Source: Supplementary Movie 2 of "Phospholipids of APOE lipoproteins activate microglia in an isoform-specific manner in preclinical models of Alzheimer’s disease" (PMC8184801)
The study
The authors compare lipoprotein particles carrying human APOE3 or APOE4, made by cultured mouse astrocytes, and test how each affects the response of microglia to amyloid β (Aβ) in preclinical mouse models of Alzheimer's disease.

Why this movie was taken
It is one of a pair of live recordings; this one is the APOE4 case, and Movie 1 is the APOE3 case. An anaesthetised 3-month-old male Cx3cr1-GFP mouse had Aβ labelled with HiLyte Fluor 555, preincubated for 24 h with APOE4 lipoproteins, injected about 300 µm below the surface of the exposed cortex. Green: GFP in microglia (the line also labels peripheral mononuclear cells). Red: labelled Aβ, marking the infusion site. In vivo two-photon imaging, single panel; per the methods, each stack has 11 slices 3 µm apart, projected to one image and drift-corrected, one stack per minute for 80 min, starting soon after injection (mice were under the microscope within 5 min). About 0.4 µm per pixel at 1024 × 1024; no clock or scale bar is visible in the first and last frames.

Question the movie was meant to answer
How, if at all, do microglia and their processes move or change relative to the injected Aβ over this period?

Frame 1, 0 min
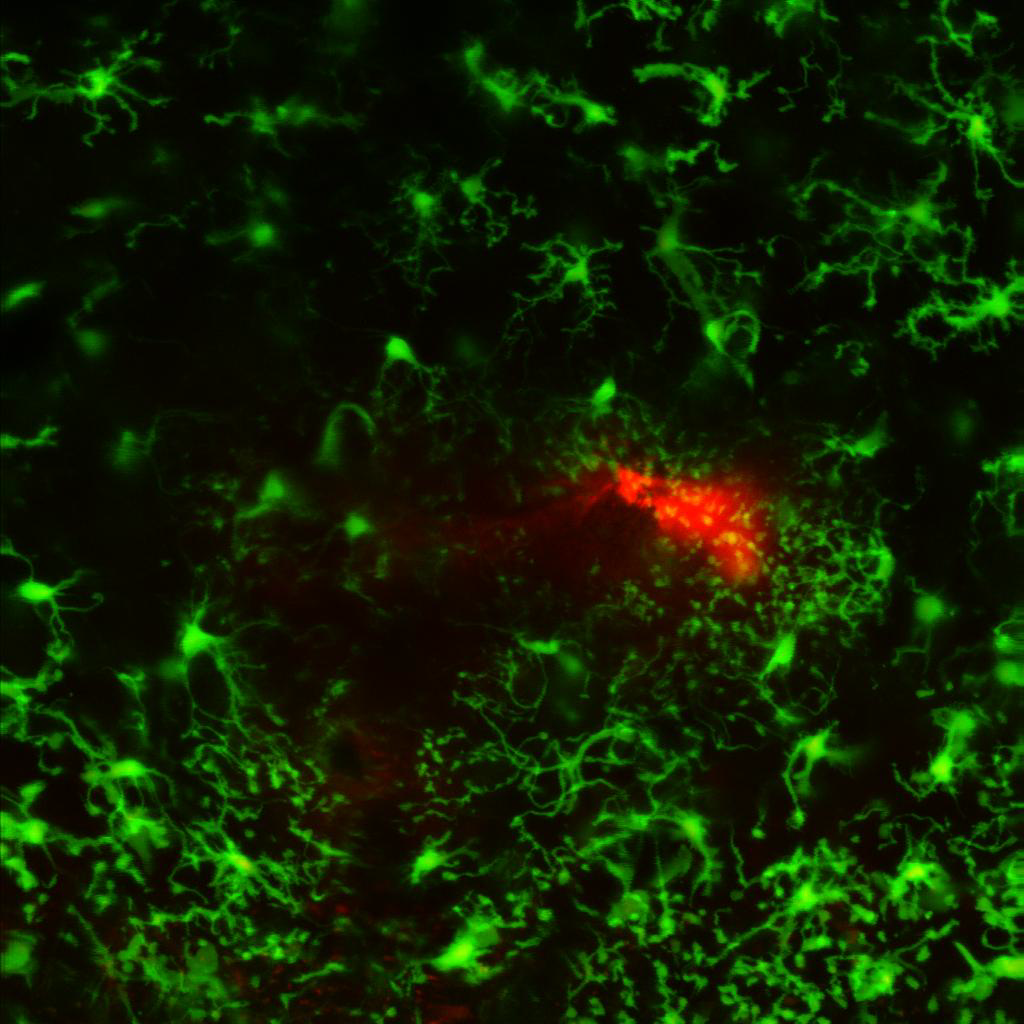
Microglia, the resident phagocytes of the cortex, hold their cell bodies in spaced territories while their thin, branched processes continually extend and retract to sample the tissue. In other work, ATP and ADP from damaged cells act through P2Y12 receptors to draw these processes to an injury within minutes, well before cell bodies migrate; Aβ can then be bound and engulfed through receptors including TREM2, which also binds APOE lipoproteins. Here the question is how microglia respond to Aβ preincubated with APOE4 particles. The needle wound is a stimulus too, so this movie alone cannot separate damage from Aβ.

The response has probably already begun. Farther from the deposit, several microglia keep arbors branching in many directions, as expected of surveying cells. Around the compact labelled Aβ, especially along one flank, GFP-positive processes form a dense mesh with many small, bulbous tips, while nearby somata remain outside it and some send their arbors toward it. Some GFP overlaps the Aβ, but in a projection through about 30 µm that does not prove contact or uptake. Fainter Aβ signal trails away from the deposit beside a GFP-poor zone, possibly the injection track or damaged tissue. Other GFP-positive cells bend around curved or tubular outlines, probably capillaries.

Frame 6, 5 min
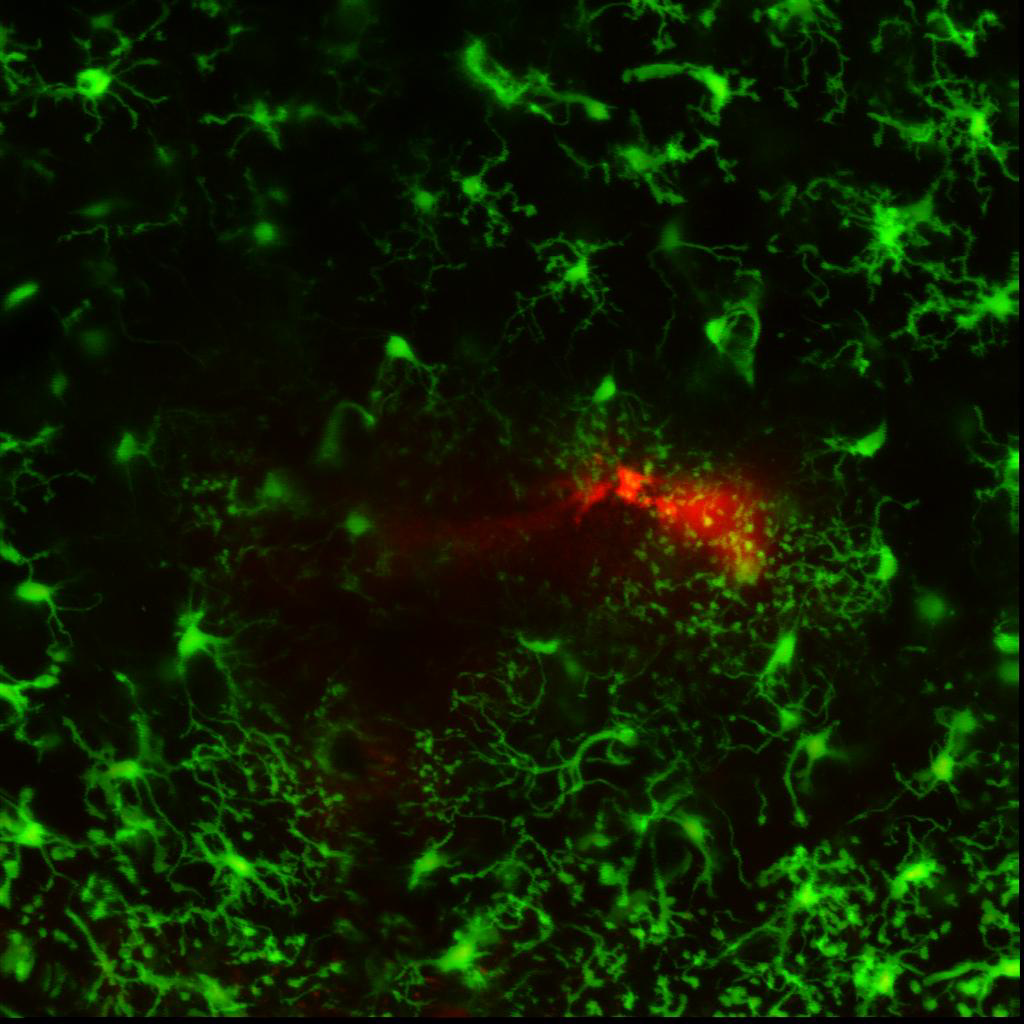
Microglia closest to the deposit are probably sending their process tips inward while their somata hold position, the early, process-led phase of the response. Over these five minutes, GFP-positive bulbous tips overlap the far end of the labelled Aβ more, while the mesh behind them, toward the soma on its outer side, becomes more open. That would fit actin-driven extension up a purinergic gradient, but the movie does not identify the signal, and it does not show that the arbor behind is the source of the new tips.

The reason for caution is that the Aβ dims by about a quarter in the same minutes and looks patchier, with a clearer strand along the presumed track. Distant cells and vessel-like outlines also sharpen or fade, and a large cell far from the deposit gains a compact, star-shaped body by about 4 min. A shift in sampled depth would explain all of these and could open the mesh and exaggerate the advance, so the dimming is not evidence of clearance. Most distant microglia remain branched in many directions, so any directed response is still local.

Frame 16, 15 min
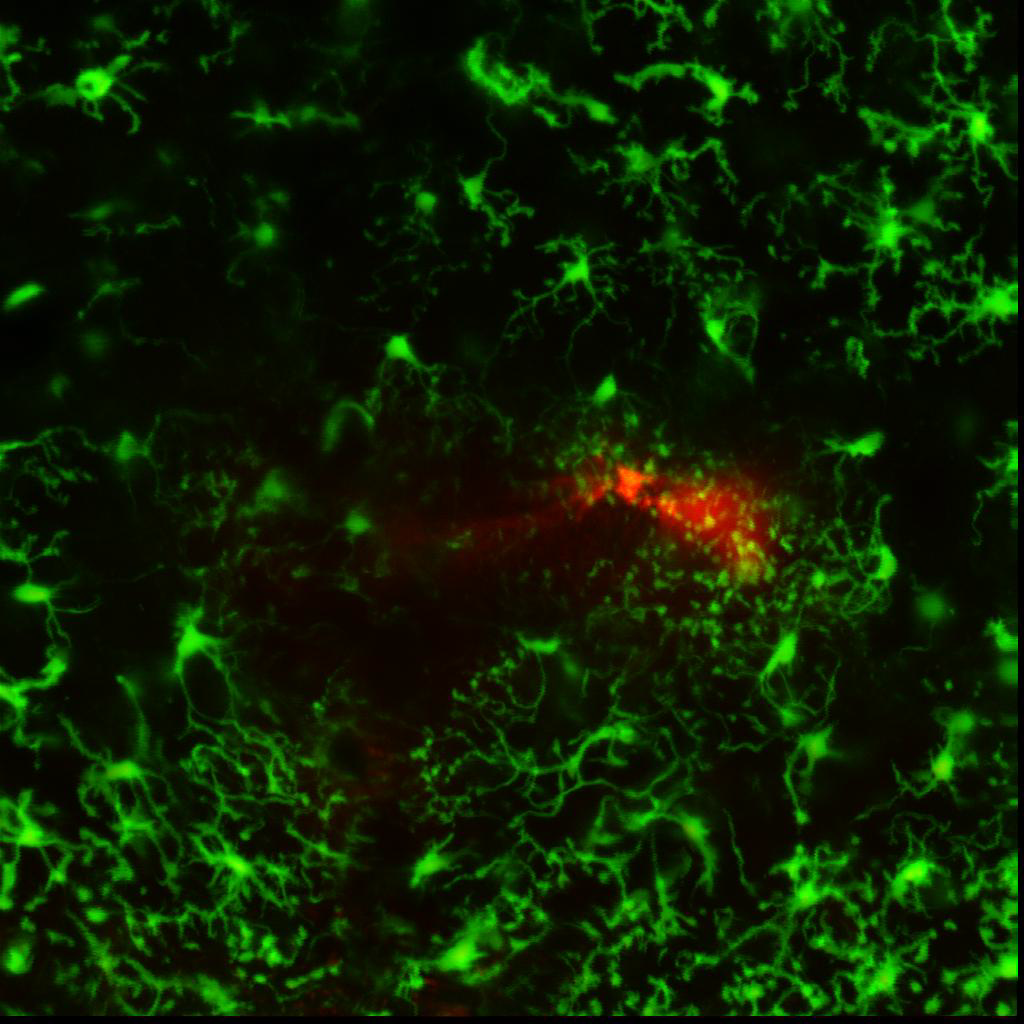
Microglia bordering the deposit keep placing process tips onto the Aβ while their somata stay in place. Over these ten minutes slightly more GFP-positive tips overlap the labelled Aβ, along its outer end and on the side facing the nearest soma opposite. The clearest directed change is at the deposit's inner end, where the adjacent cell lays thin, parallel processes across the strand of Aβ that leads back along the presumed track. Its arbor is now oriented at the target, probably through local actin remodelling that lengthens the branches facing it.

The mesh between the outer flank and its soma becomes sparsest at about 10 min and refills by 15, with strands that look longer and more separate. The Aβ dims further and partly recovers over the same minutes, so this dip probably reflects sampled depth rather than withdrawal of arbor. The tips remain scattered and do not form a closed shell. The compact Aβ persists, so overlap could mean contact or screening, but does not show uptake. Distant microglia still branch in several directions, so recruitment still looks local.

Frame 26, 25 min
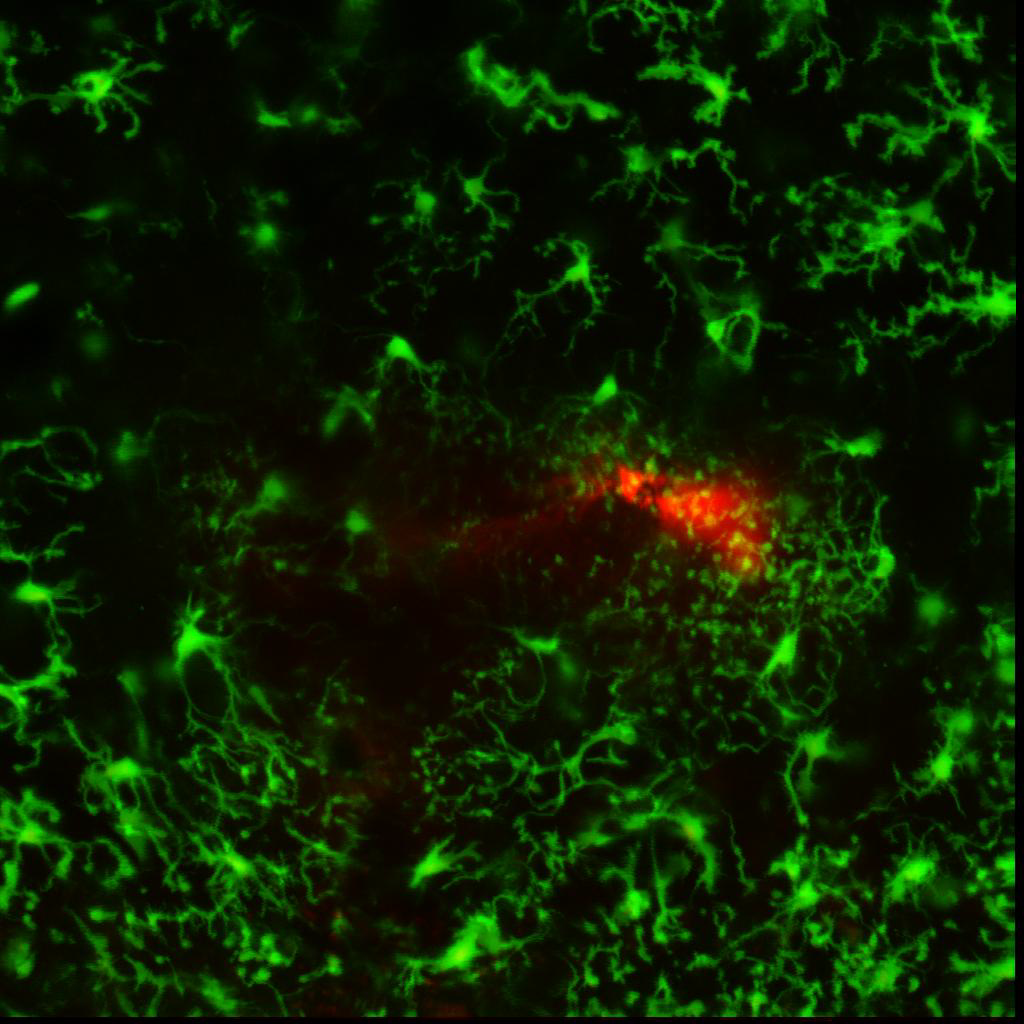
Microglia around the deposit now seem to be holding and reworking the tips they already sent onto the Aβ. GFP-positive tips still stud it, but their overlap no longer increases and looks a little sparser at the outer end. Between that end and the neighbouring soma, the processes form a more filamentous, branched mesh, and nearby somata stay put. Tips may be turning over as fast as they arrive, perhaps because an initial wound signal is fading or because they have reached their target; the movie cannot tell which.

Some directed growth continues around it. The processes laid across the Aβ strand at the deposit's inner end now end in a few bulbous tips at its far edge, bordering the GFP-poor zone. A cell farther out lengthens a thin process toward the deposit by roughly 10 µm, although shifting depth may contribute. Another large cell draws its long branches into a more compact, tangled arbor that does not face the Aβ. Recruitment is therefore limited to a few processes. The compact Aβ persists, with no sign of clearance.

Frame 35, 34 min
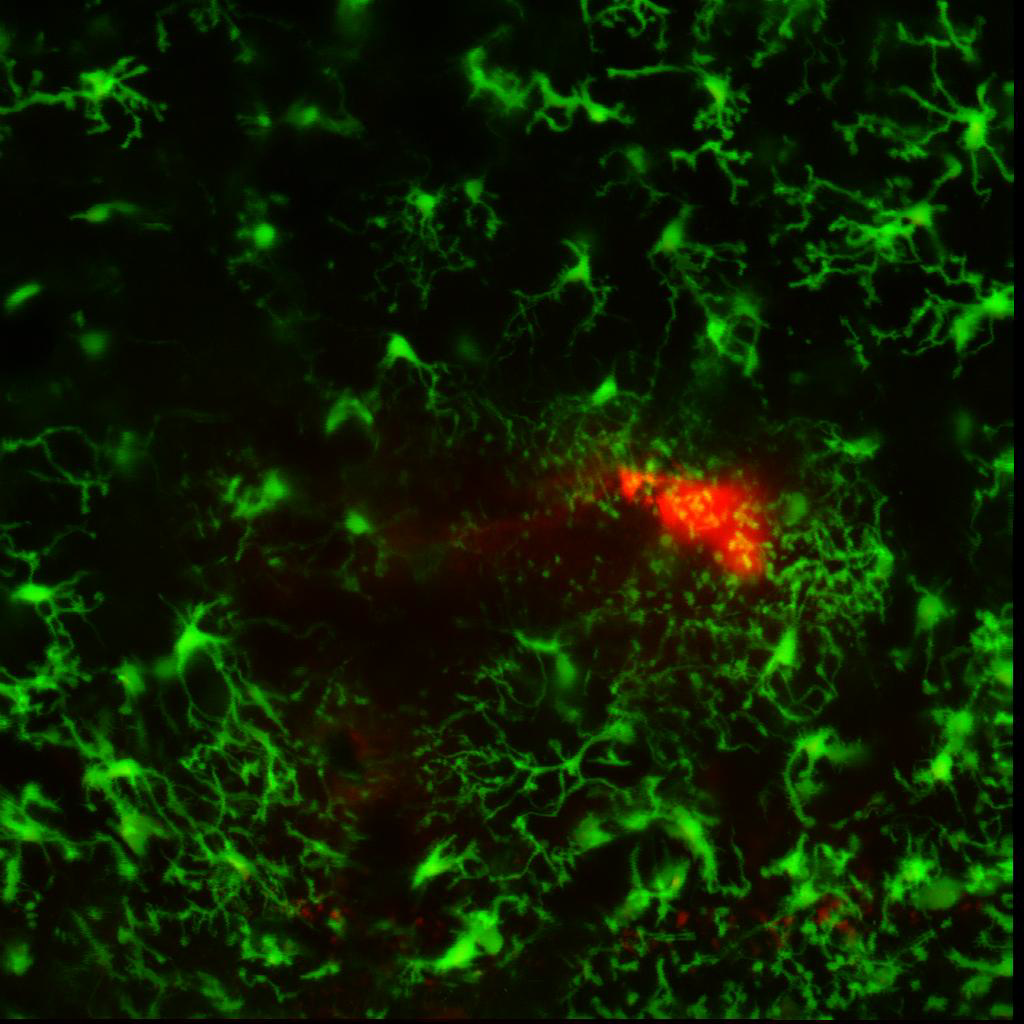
Microglia around the deposit keep the number of tips over the Aβ roughly steady, yet they are still extending processes around it. The thin process from a cell farther out grows down until, by 34 min, its tip meets the arbor of the cell at the deposit's inner end. That cell's own tips collect past the far edge of the Aβ strand, inside the GFP-poor zone. Adjoining somata hold position. The plateau seen at 25 min therefore applies to overlap with the Aβ, not to all directed growth. Farther out, a large cell tangles its arbor at about 27 to 28 min and loosens it within a few minutes, without reference to the deposit.

In the last minute, the Aβ abruptly looks brighter and more continuous, with slightly fewer tips over it. Cells and vessel-like outlines change at the same moment, so a shift in sampled depth is the likely cause. It probably also accounts for the scattered puncta in the Aβ channel that become clearer far from the deposit; they could be spread Aβ or autofluorescence, and do not show Aβ being carried there. There is still no closed microglial shell, and neither uptake nor clearance is evident.

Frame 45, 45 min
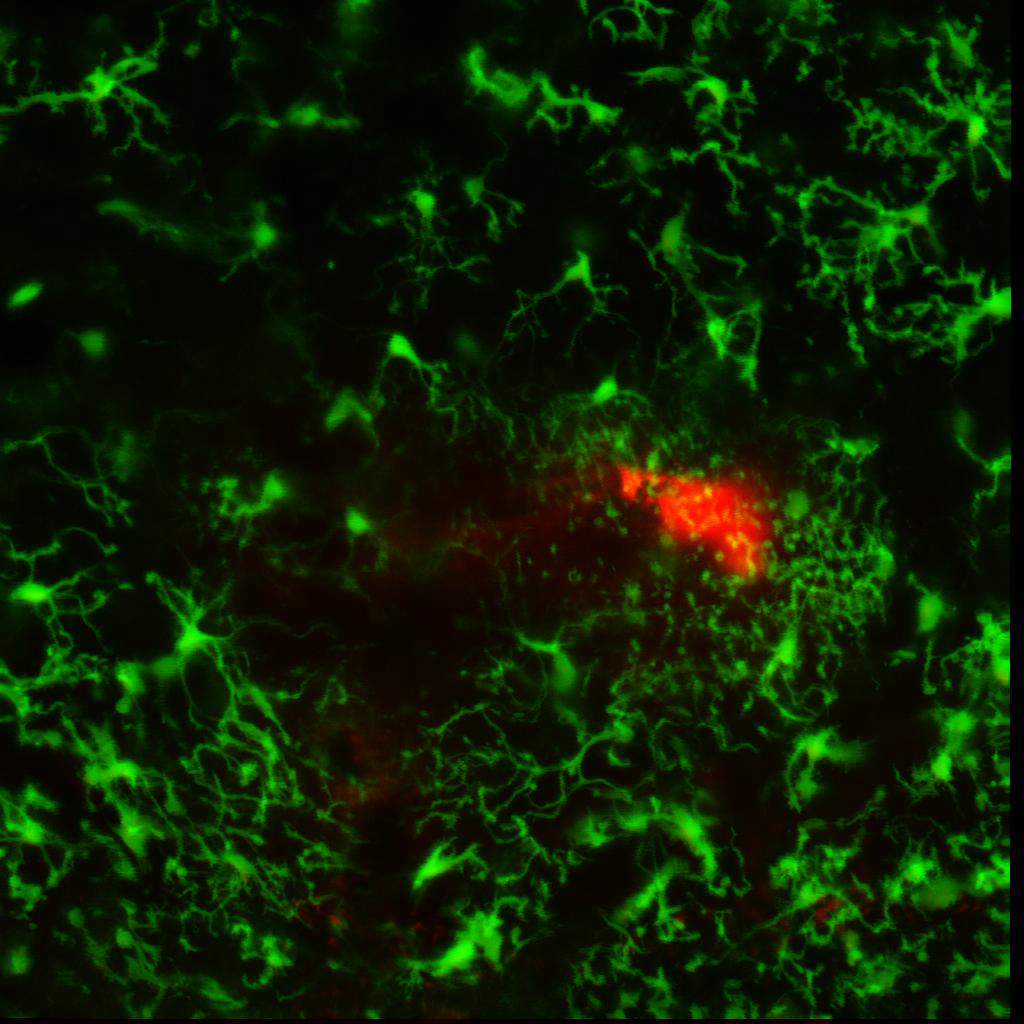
Microglia around the deposit keep adding a few directed processes while the number of tips over the Aβ itself stays flat or falls slightly. The thin process that a farther cell had sent down persists and remains in contact range of the inner-end cell. Nearby, a cell wrapped around a tubular outline grows a second process toward the same flank, starting as a bulbous stub at about 38 min and extending by roughly another 10 µm by the end. The cell on the upper outer side of the deposit also fills in its branches toward the outer mesh, and more tips stand beyond the Aβ strand in the GFP-poor zone. Neighbouring somata stay put and no shell closes.

Farther out, microglia remodel without a shared direction. One large cell knots its arbor at about 38 to 42 min and reopens it by 45, while its neighbour draws branches into longer, looping strands. Such motility makes general microglial paralysis an unlikely reason for the limited coverage; a weak attractant or limited engagement with the Aβ remains possible. The compact Aβ keeps its outline, with no visible clearance.

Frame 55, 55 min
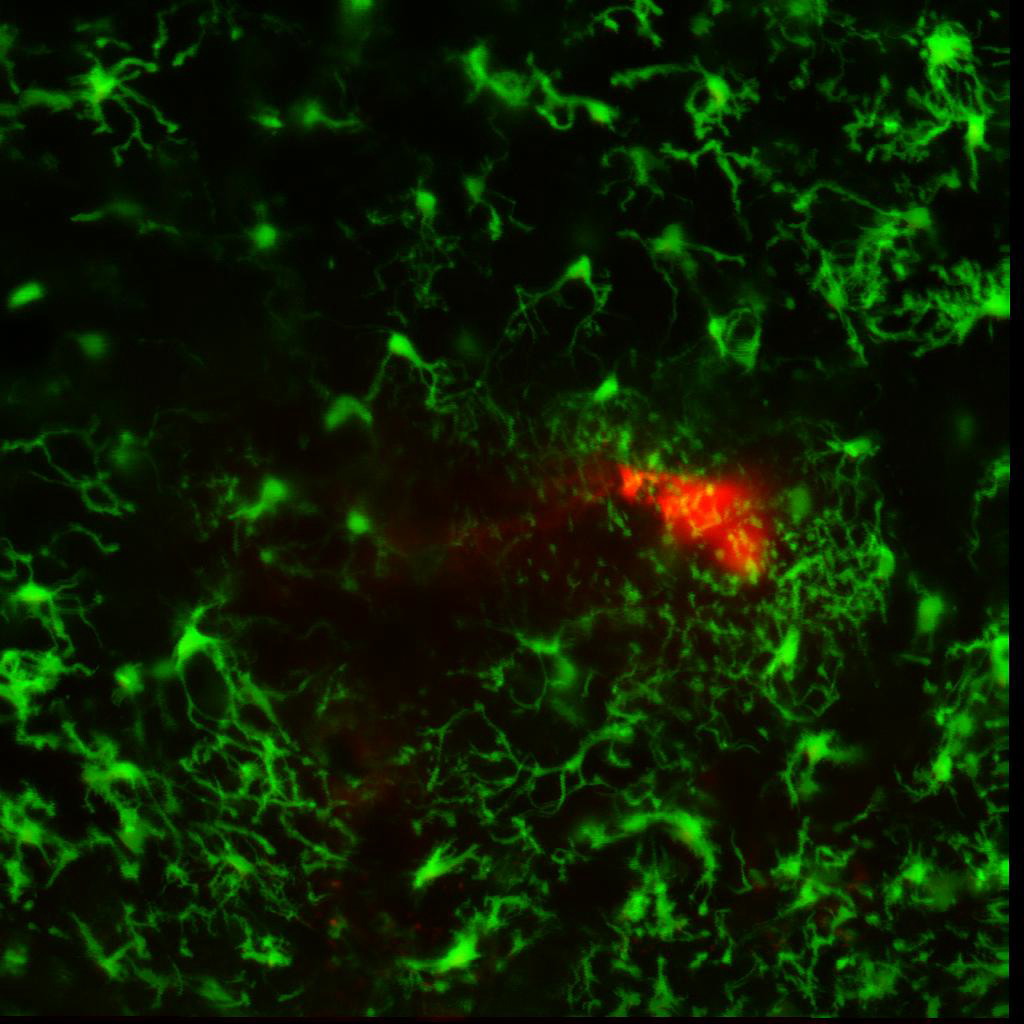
Several microglia away from the deposit are gathering their processes onto small local targets, while those bordering the Aβ keep turning over and hold the processes they sent. One large cell on the deposit's upper outer side begins with a widely branched arbor. Around 50 minutes, it draws many branches into a tangle on one side of its stationary soma; the tangle is densest at about 52 to 53 minutes, then starts to loosen. A neighbour farther from the Aβ builds a similar, brighter knot. Another cell keeps the basket it has held since the start around a rounded gap at the end of a tubular outline, probably a small vessel.

In other work, focal ATP or ADP release causes such convergence through P2Y12 (PMC7840491), but intense neuronal activity, small injuries or imaging stress are also possible here. These microglia can therefore still mount fast, focused responses. At the deposit, one process now clearly spans the Aβ strand and ends in a bulb in the GFP-poor zone, and the two thin processes from farther cells persist. Overlap with the Aβ itself shows no clear net advance, and neither shell formation nor clearance is evident.

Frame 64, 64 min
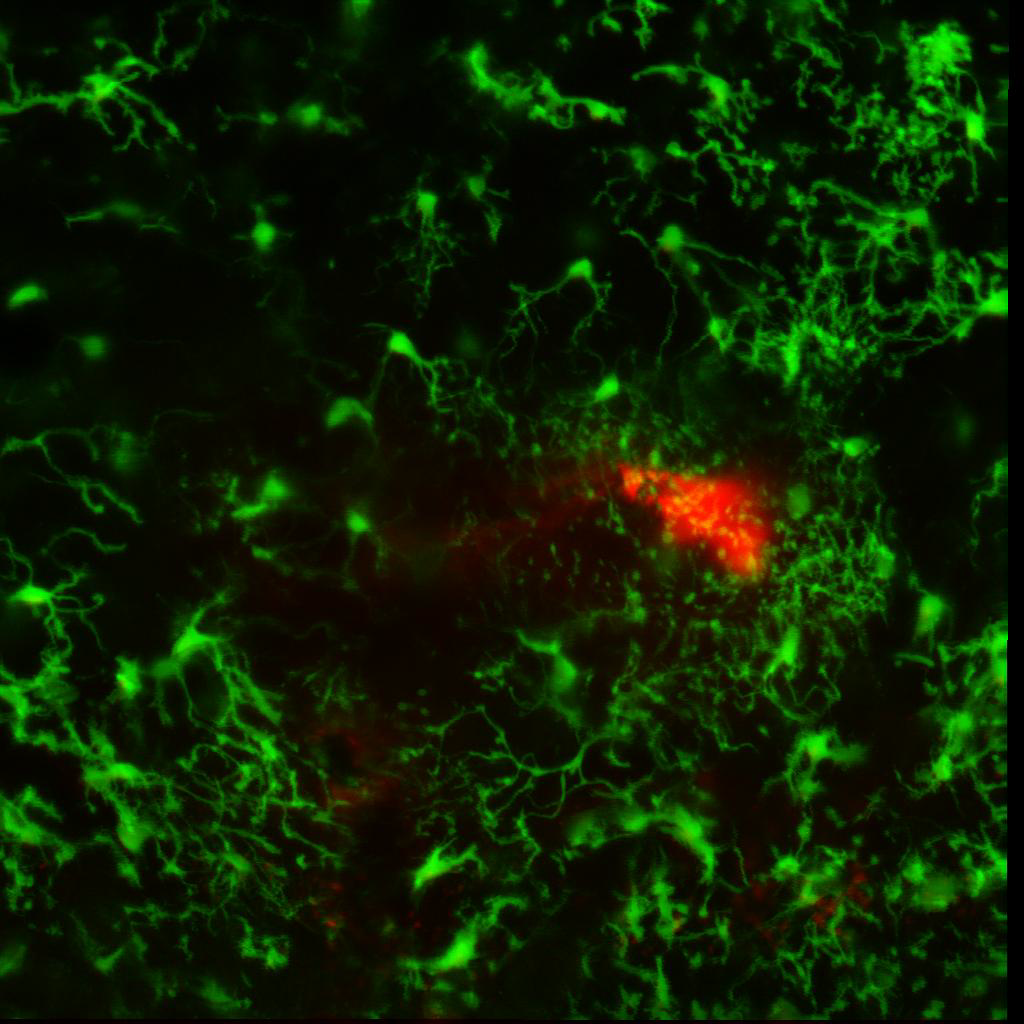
Microglia on the deposit's upper outer side are now converging on a shared site that lies between them, short of the Aβ. The cell with the long-standing basket first thickens its far wall, by about 58 to 59 minutes, then pushes a dense fan of processes away from its soma, its bright front advancing about 13 µm by 64 min, or 2 µm per minute. Two larger neighbours rearrange their tangles into a ring, and from about 61 minutes their bulbous tips advance toward that fan until the arbors meet near 63 to 64 minutes. All three somata hold position.

Such coordinated convergence suggests a focal attractant, probably ATP or ADP acting through P2Y12, from a stressed cell, small vessel leak or imaging injury. No labelled Aβ is evident at the site, though dim or out-of-volume material cannot be excluded. Tips also appear from about 62 min between it and a cell bordering the deposit, so recruitment may be spreading. At the Aβ itself, tips keep turning over without clear advance or clearance, while the processes already beyond the strand persist.

